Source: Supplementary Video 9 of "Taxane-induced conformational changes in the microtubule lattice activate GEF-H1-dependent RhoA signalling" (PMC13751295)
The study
The authors ask how taxanes, drugs that stabilize microtubules, act on cells outside division. They focus on GEF-H1, an activator of the small GTPase RhoA that is known to be held inactive on microtubules, using cultured human cells and purified proteins.

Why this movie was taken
It follows GEF-H1 and microtubules live in the same cell before and after drug addition. The cells are HT1080 human fibrosarcoma cells transiently transfected with two markers, shown side by side: GFP-GEF-H1 (left) and mCherry-α-tubulin, which labels microtubules (right). Both are shown in inverted grey, so darker means more signal. Spinning disc confocal, one image every 30 s, 20 min in total. After the first 10 min without drug, 10 µM paclitaxel is added; from then on the frames carry a pink border and '+PTX'. The printed clock is mm:ss. Scale bar 20 µm.

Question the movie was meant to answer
Does adding paclitaxel change where GEF-H1 is in the cell relative to microtubules, or not, and if so, how soon?

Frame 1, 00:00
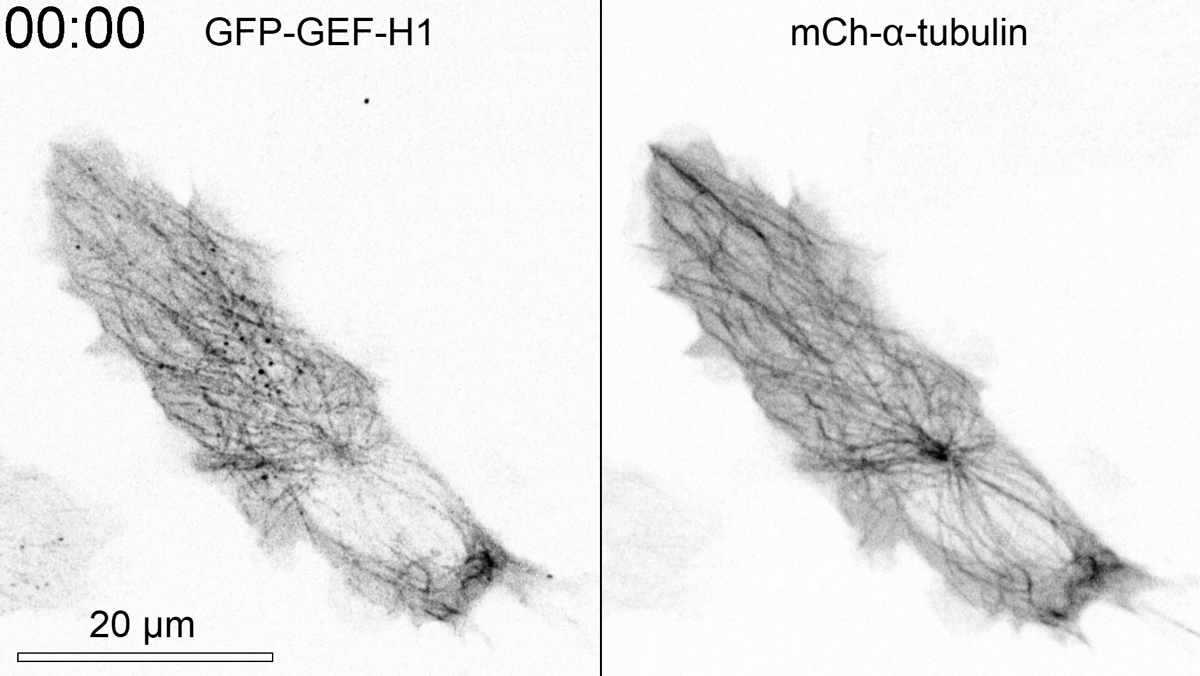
This HT1080 cell is holding much of its GEF-H1 on its microtubules, the state in which other work finds this RhoA activator to be inactive. Microtubules radiate from a centrosome beside the nucleus, the pale oval that excludes both markers, and run forward into the long, broad part of the cell and back around the nucleus to a narrow end with a trailing fibre. That shape suggests a polarized cell with its front on the broad side, though one frame cannot show migration.

GFP-GEF-H1 traces many of the same filaments, but not in proportion to tubulin: the centrosome, the densest tubulin site, is only weakly marked. GEF-H1 also forms a cytoplasmic haze and dots, mostly ahead of the centrosome, without clear tubulin counterparts; these could be vesicle-associated protein or aggregates from overexpression.

Normally, microtubule loss frees GEF-H1 to load RhoA with GTP, which drives actomyosin contraction. Paclitaxel poses a sharper test, because it binds the lattice and stabilizes microtubules. If GEF-H1 only needs polymer, it should stay bound; if it senses lattice structure, it may come off intact filaments. The first ten drug-free minutes provide the baseline. The markers report location, so RhoA activity would have to be inferred.

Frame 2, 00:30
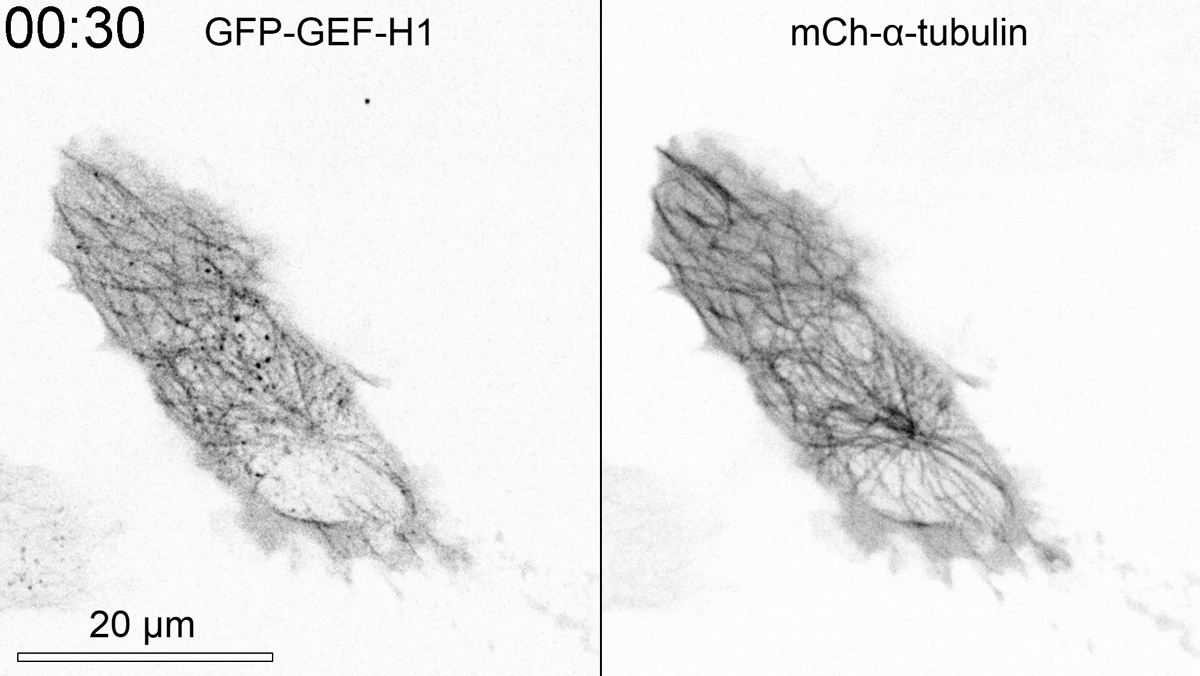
The cell has pulled in its rear, most likely because adhesions there gave way. The back edge and nucleus have moved several micrometres forward, the centrosome about 3 µm, and membrane fragments now lie along the old path of the tail. The leading end did not advance and even drew back slightly, so the cell shortened. That fits a fast recoil of a stretched tail better than steady crawling, and it supports the front-rear polarity suggested earlier. Rear retraction usually depends on RhoA and myosin II, but neither is reported here.

The microtubule array travelled with the cell body and stayed centred on the centrosome. Several filaments ahead of it are now more curved, probably bent as the cell shortened. GEF-H1 still traces many of them and its dots persist, while the dense rear patch it shared with tubulin has dispersed. Abrupt shape change is therefore part of the drug-free baseline and occurs without visible wholesale release of GEF-H1.

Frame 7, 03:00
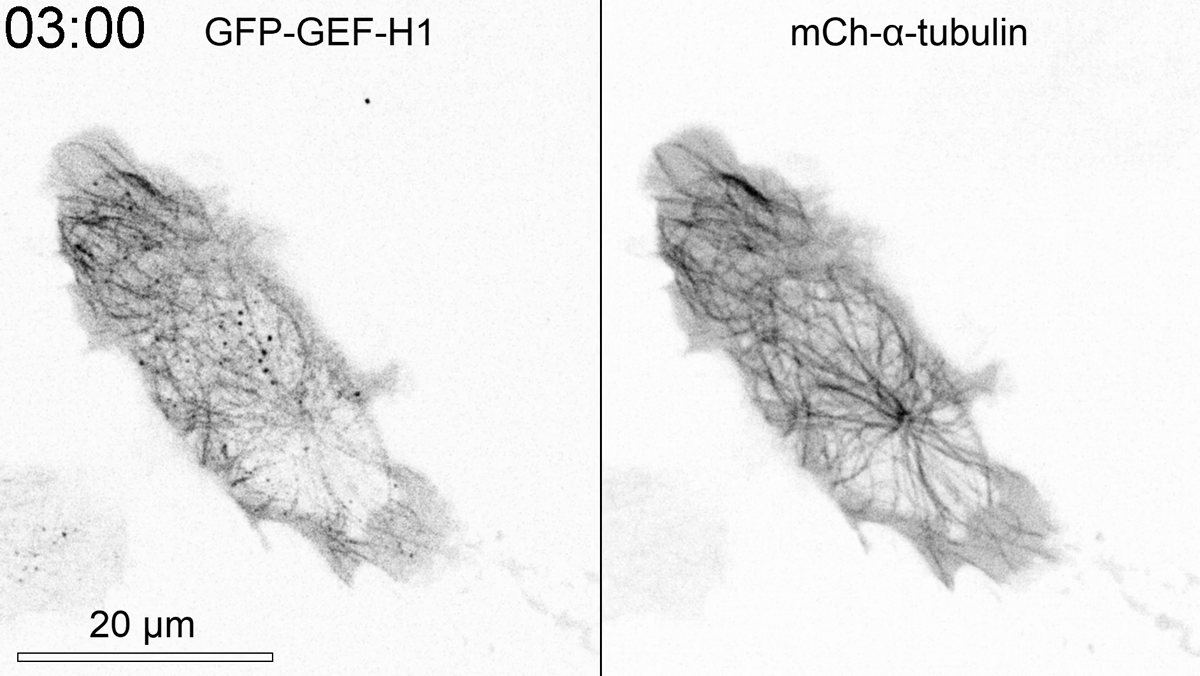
The cell is re-spreading at the end it had just pulled in. The tail finishes withdrawing by 01:00, then from about 02:00 a broad, thin lamella grows out there, holding few microtubules. The opposite end remodels its edge with little net advance, and the centrosome drifts only about 1 µm, so the front-rear polarity inferred earlier now looks weak. Retraction followed by protrusion probably reflects local shifts between contractile and Rac-driven actin activity, which these markers cannot show.

GEF-H1 stays on polymer but favours certain microtubules. It marks filaments crowded along the retracted edge at 01:00-01:30, so the earlier dispersal there was temporary, and by 03:00 those in the far end stand out. Radial microtubules crossing the nucleus and around the centrosome, clear in tubulin, carry roughly a third less of it per tubulin than filaments elsewhere. In other cells GFP-GEF-H1 prefers dynamic, tyrosinated microtubules over stable, acetylated ones (PMC13559774), so such lattice differences could explain this, as could uneven access. Haze in the new lamella appears in both channels, fitting soluble protein rather than selective GEF-H1 recruitment. Uneven, shifting binding thus belongs to the drug-free baseline.

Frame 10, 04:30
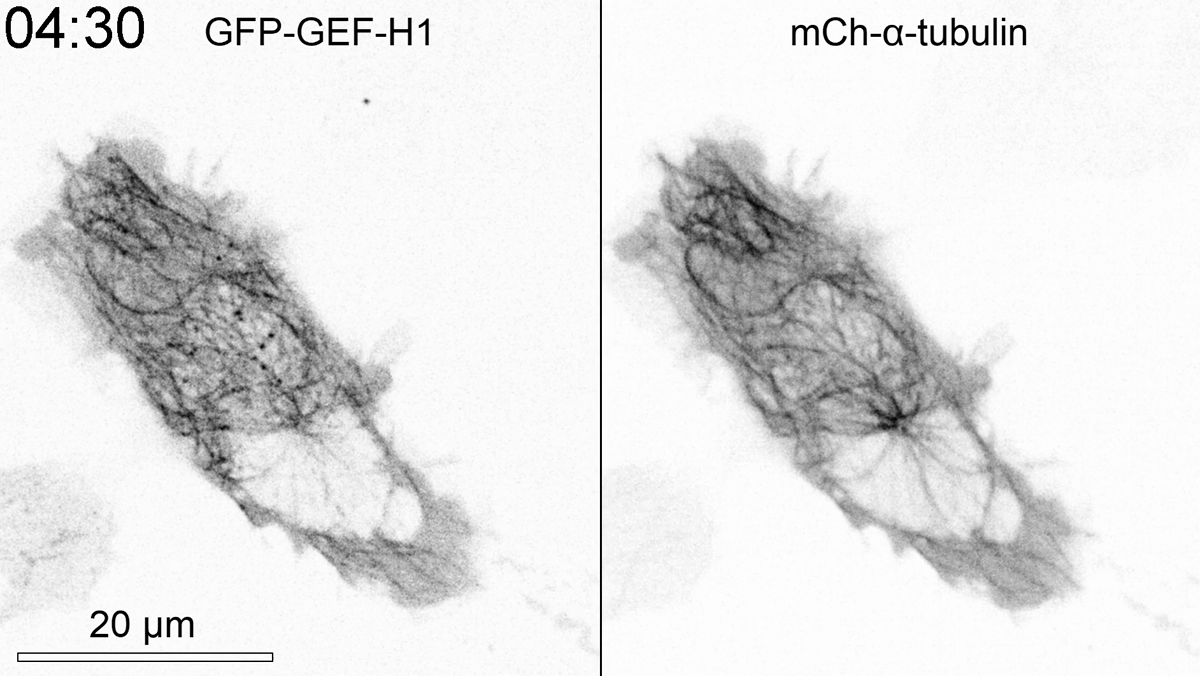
The cell keeps remodelling both ends, and GEF-H1 stays with the microtubules as they are bent and rearranged. At the end that first looked like the front, the edge shrinks back slightly by 04:00-04:30, leaving thin spikes, probably retraction fibres, beside small new lobes. Microtubules just behind it curl into loops, most likely buckling under local contraction or retrograde actin flow. The opposite lamella advances 2-3 µm, and microtubules now skirt the nucleus and enter it, whereas earlier it held few. The far end of the nuclear space stretches about 3 µm the same way and bulges into a rounded lobe behind a bundle of microtubules. This is probably a lobe of the nucleus, squeezed by that bundle, though a vacuole pressed against it is possible.

GEF-H1 follows both changes: it marks the curled filaments and long arcs, and from 03:30 the bundles along the nuclear flank and lamella edge. Bending alone therefore causes no obvious release. The centrosome remains comparatively poor in GEF-H1.

Haze deepens in both channels while a speck outside the cell and the neighbour's GEF-H1 dots fade, suggesting a focus shift upward, so I would not read this haze as GEF-H1 leaving polymer.

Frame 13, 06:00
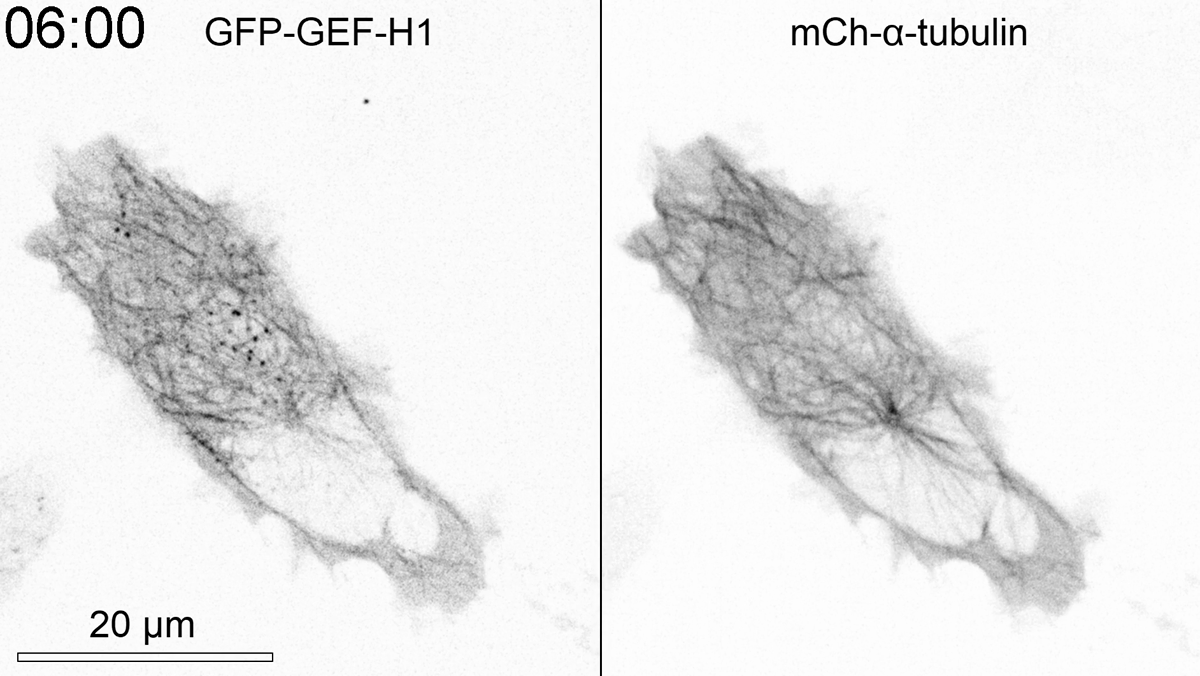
The cell relaxes the contracted end it had 90 s earlier, and GEF-H1 stays on microtubules as they rearrange. Separate rounded lobes at that end at 05:00 fill in to a broader, continuous edge by 06:00, and the tight microtubule curls behind it give way to straighter filaments running along the cell. Buckled microtubules probably straighten elastically or are replaced by new growth as local compression eases; some curls may also have left the focal plane. The opposite lamella barely advances, but the nuclear space stretches another 1-2 µm toward it, with microtubules still indenting the neck of its rounded end lobe.

GEF-H1 marks many of the straighter filaments and the bundle along the nuclear flank, while the centrosome remains weakly marked.

The GEF-H1 dots nearly vanish at 05:00 and return by 06:00 in step with the speck outside the cell, so this is refocusing, not dissolution and reassembly. The radial microtubules crossing the nucleus fade as focus rises and return with it, so they probably run beneath it. GEF-H1 dots and filaments must therefore be compared at matching focus after paclitaxel.

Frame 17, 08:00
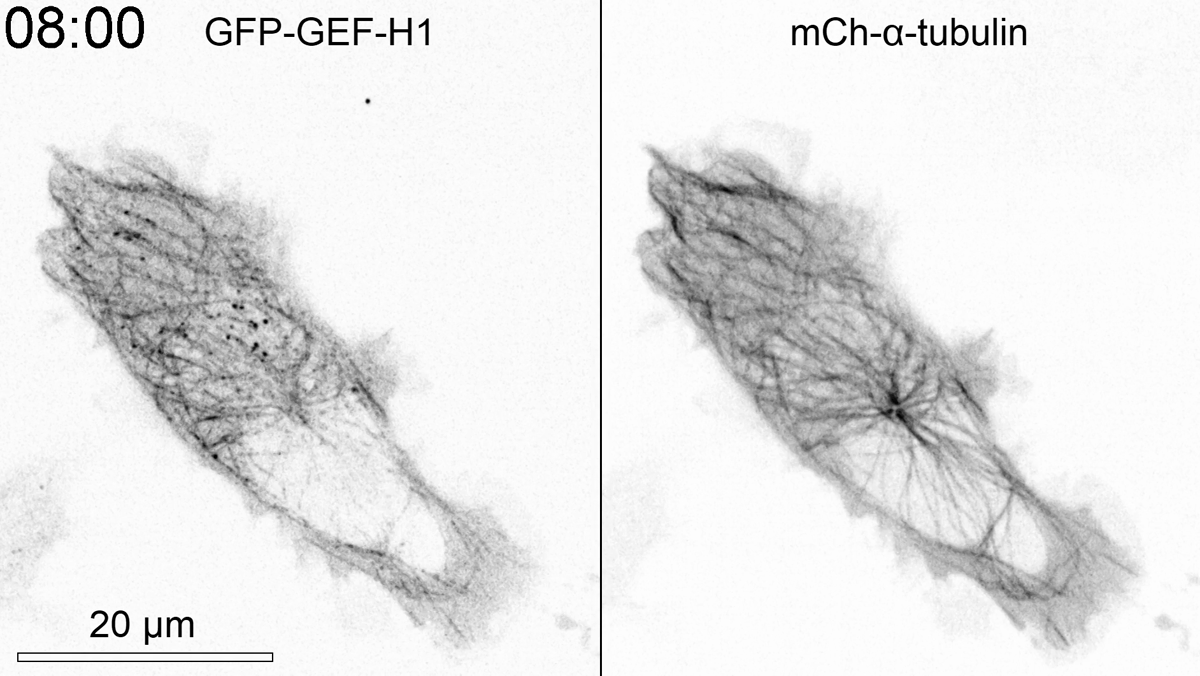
The cell is committing more to protrusion at the end it first retracted. Its lamella advances about 3 µm from 06:00 to 08:00, probably through Rac- and Arp2/3-driven actin growth. The nucleus extends 1-2 µm the same way while the centrosome barely moves, so forces on the nucleus probably come from the stretching cell body, not from transport of the whole array. At the opposite end the edge draws in by 07:30 into a notch between two lobes, and microtubules bunch along it, though a thin ruffle appears beside it by 08:00. The cell may be reversing its polarity.

Microtubules enter the lamella progressively and splay through it by 08:00. GEF-H1 appears on several of them, so newly occupied regions acquire polymer-bound GEF-H1 too. The centrosome and its radial microtubules sharpen in tubulin, probably partly through focus, and GEF-H1 there is visible but still faint. Its dots persist. No drug-free release is evident.

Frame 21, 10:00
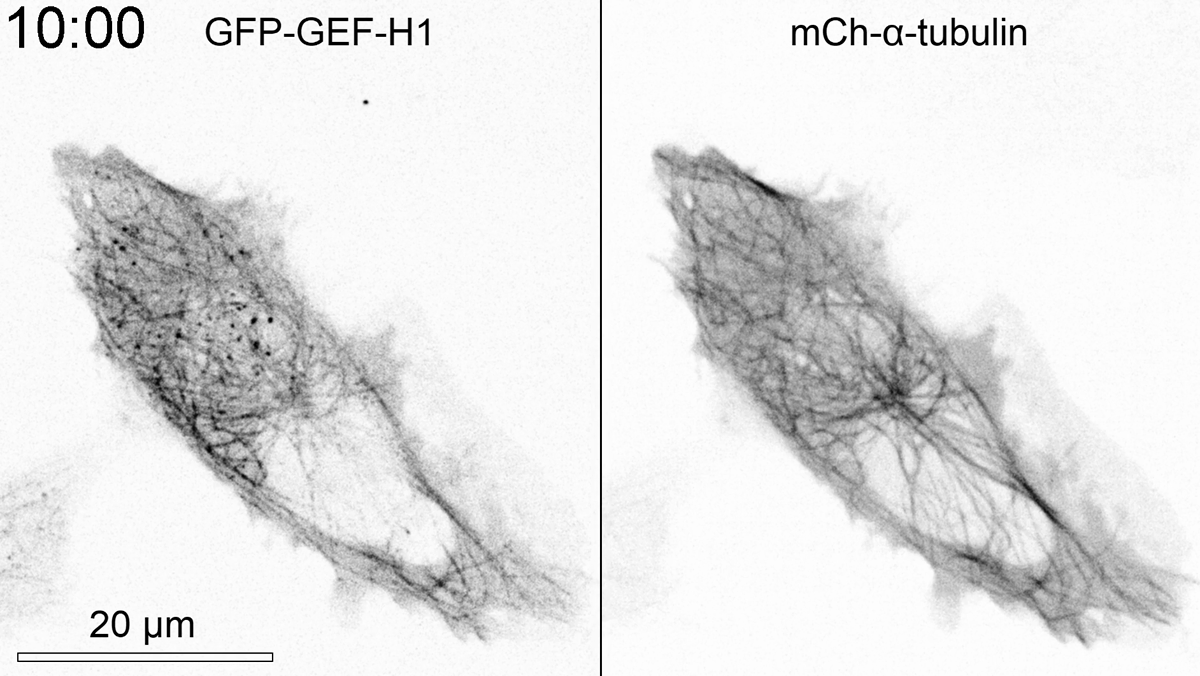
The cell completes its drug-free baseline by reversing polarity more clearly. The end first taken for the front narrows: its two lobes merge by 09:00, then its side edge draws in 2-3 µm, leaving spikes that are probably retraction fibres. The opposite end gains about 4 µm, and a very thin lamella that rims it by 08:30 spreads up the nuclear flank until it runs along most of it by 10:00, probably driven by branched actin. The centrosome moves only about 1 µm, so the edges have switched roles without much repositioning of the array's centre.

Microtubules follow into the advancing end and bundle along the nuclear flank, while the thinnest outer lamella stays almost free of them. GEF-H1 marks filaments in that end and a dense curled network on the other flank, but remains weaker at the centrosome. Haze and blurred filaments at the retracting end appear in both channels, probably because it thickened, so they do not show release. With no drug added yet, GEF-H1 is still on polymer and in dots, through retraction, buckling and protrusion: the reference for paclitaxel.

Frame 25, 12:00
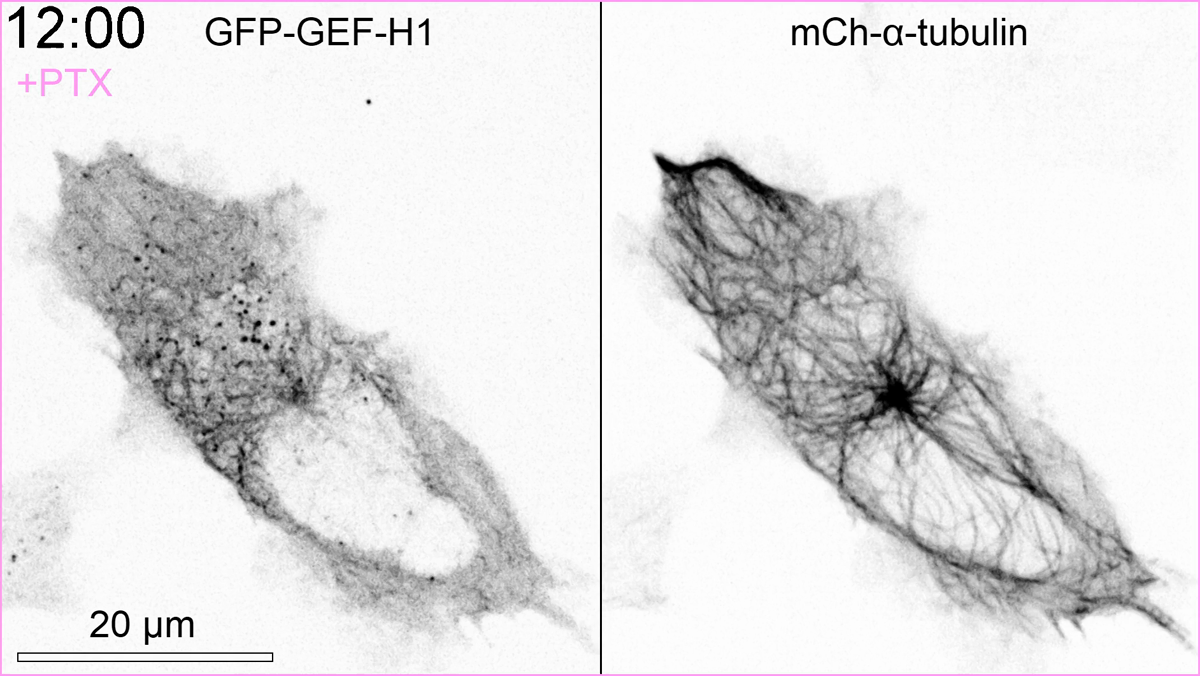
Paclitaxel makes GEF-H1 leave most microtubules while the polymer stays intact. By 10:30, the first frame with drug, GEF-H1 has largely lost its filaments at both cell ends, its contrast on microtubules in the narrowed end falling by more than half in that single 30 s step, and its cytoplasmic haze is more even. By 11:00 little filament signal remains beyond a network beside the nucleus and centrosome. Tubulin filaments, GEF-H1 dots and the outside speck stay sharp, so focus cannot explain this. Other work finds similarly near-instant release in U2OS cells (PMC13559774).

Tubulin instead gains polymer: the centrosome and the bundle at the narrowed end thicken from 11:00 as tubulin haze falls, probably because paclitaxel drives soluble subunits into microtubules. GEF-H1 also gathers at the centrosome, about a third brighter by 12:00, but less than tubulin does, so it is still losing ground per microtubule there. Paclitaxel is known to expand the lattice of preformed microtubules (PMC10049219), so a conformation GEF-H1 binds poorly is likely; rapid phosphorylation of GEF-H1 remains possible.

The thin flank lamella draws back to a thicker bulge by 12:00, and a tail remains at the far end, while faint thin veils appear at the opposite end. Freed GEF-H1 activating RhoA could drive the retraction, but similar retractions occurred without drug.

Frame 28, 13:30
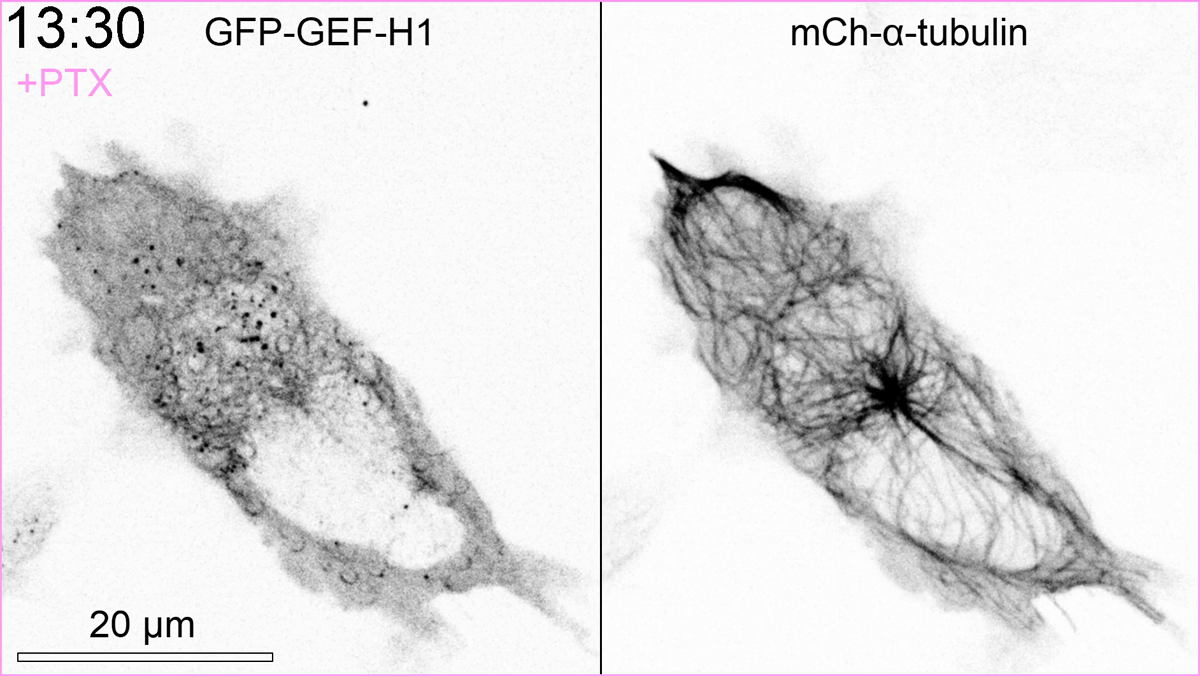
Paclitaxel continues to strip GEF-H1 from the microtubules that still held it. The network beside the nucleus, still made of recognizable filaments at 12:00-12:30, is breaking into patches and short pieces by 13:30. At the centrosome the GEF-H1 patch stops growing, with faint rays still fanning from it. Tubulin filaments stay continuous in both places, and the centrosomal aster and the bundle running from it along the nuclear flank thicken. This second phase is much slower than the first loss and unfinished, so the remaining sites probably bind GEF-H1 more tightly or are altered by the drug later.

GEF-H1 dots persist, and rings about 1 µm wide become clearer around the nucleus and in the far end. They lack obvious tubulin counterparts, so they may be vesicle rims, though small curled microtubules are possible.

The remaining bulge of the flank lamella collapses by 13:30, and the cell's area starts to fall slightly from its 12:00 peak. The bundled edge at the narrowed end also pulls in about 2 µm, while the opposite flank spreads a thin lamella. Freed GEF-H1 could be driving contraction through RhoA, but the simultaneous protrusion leaves this unproven.

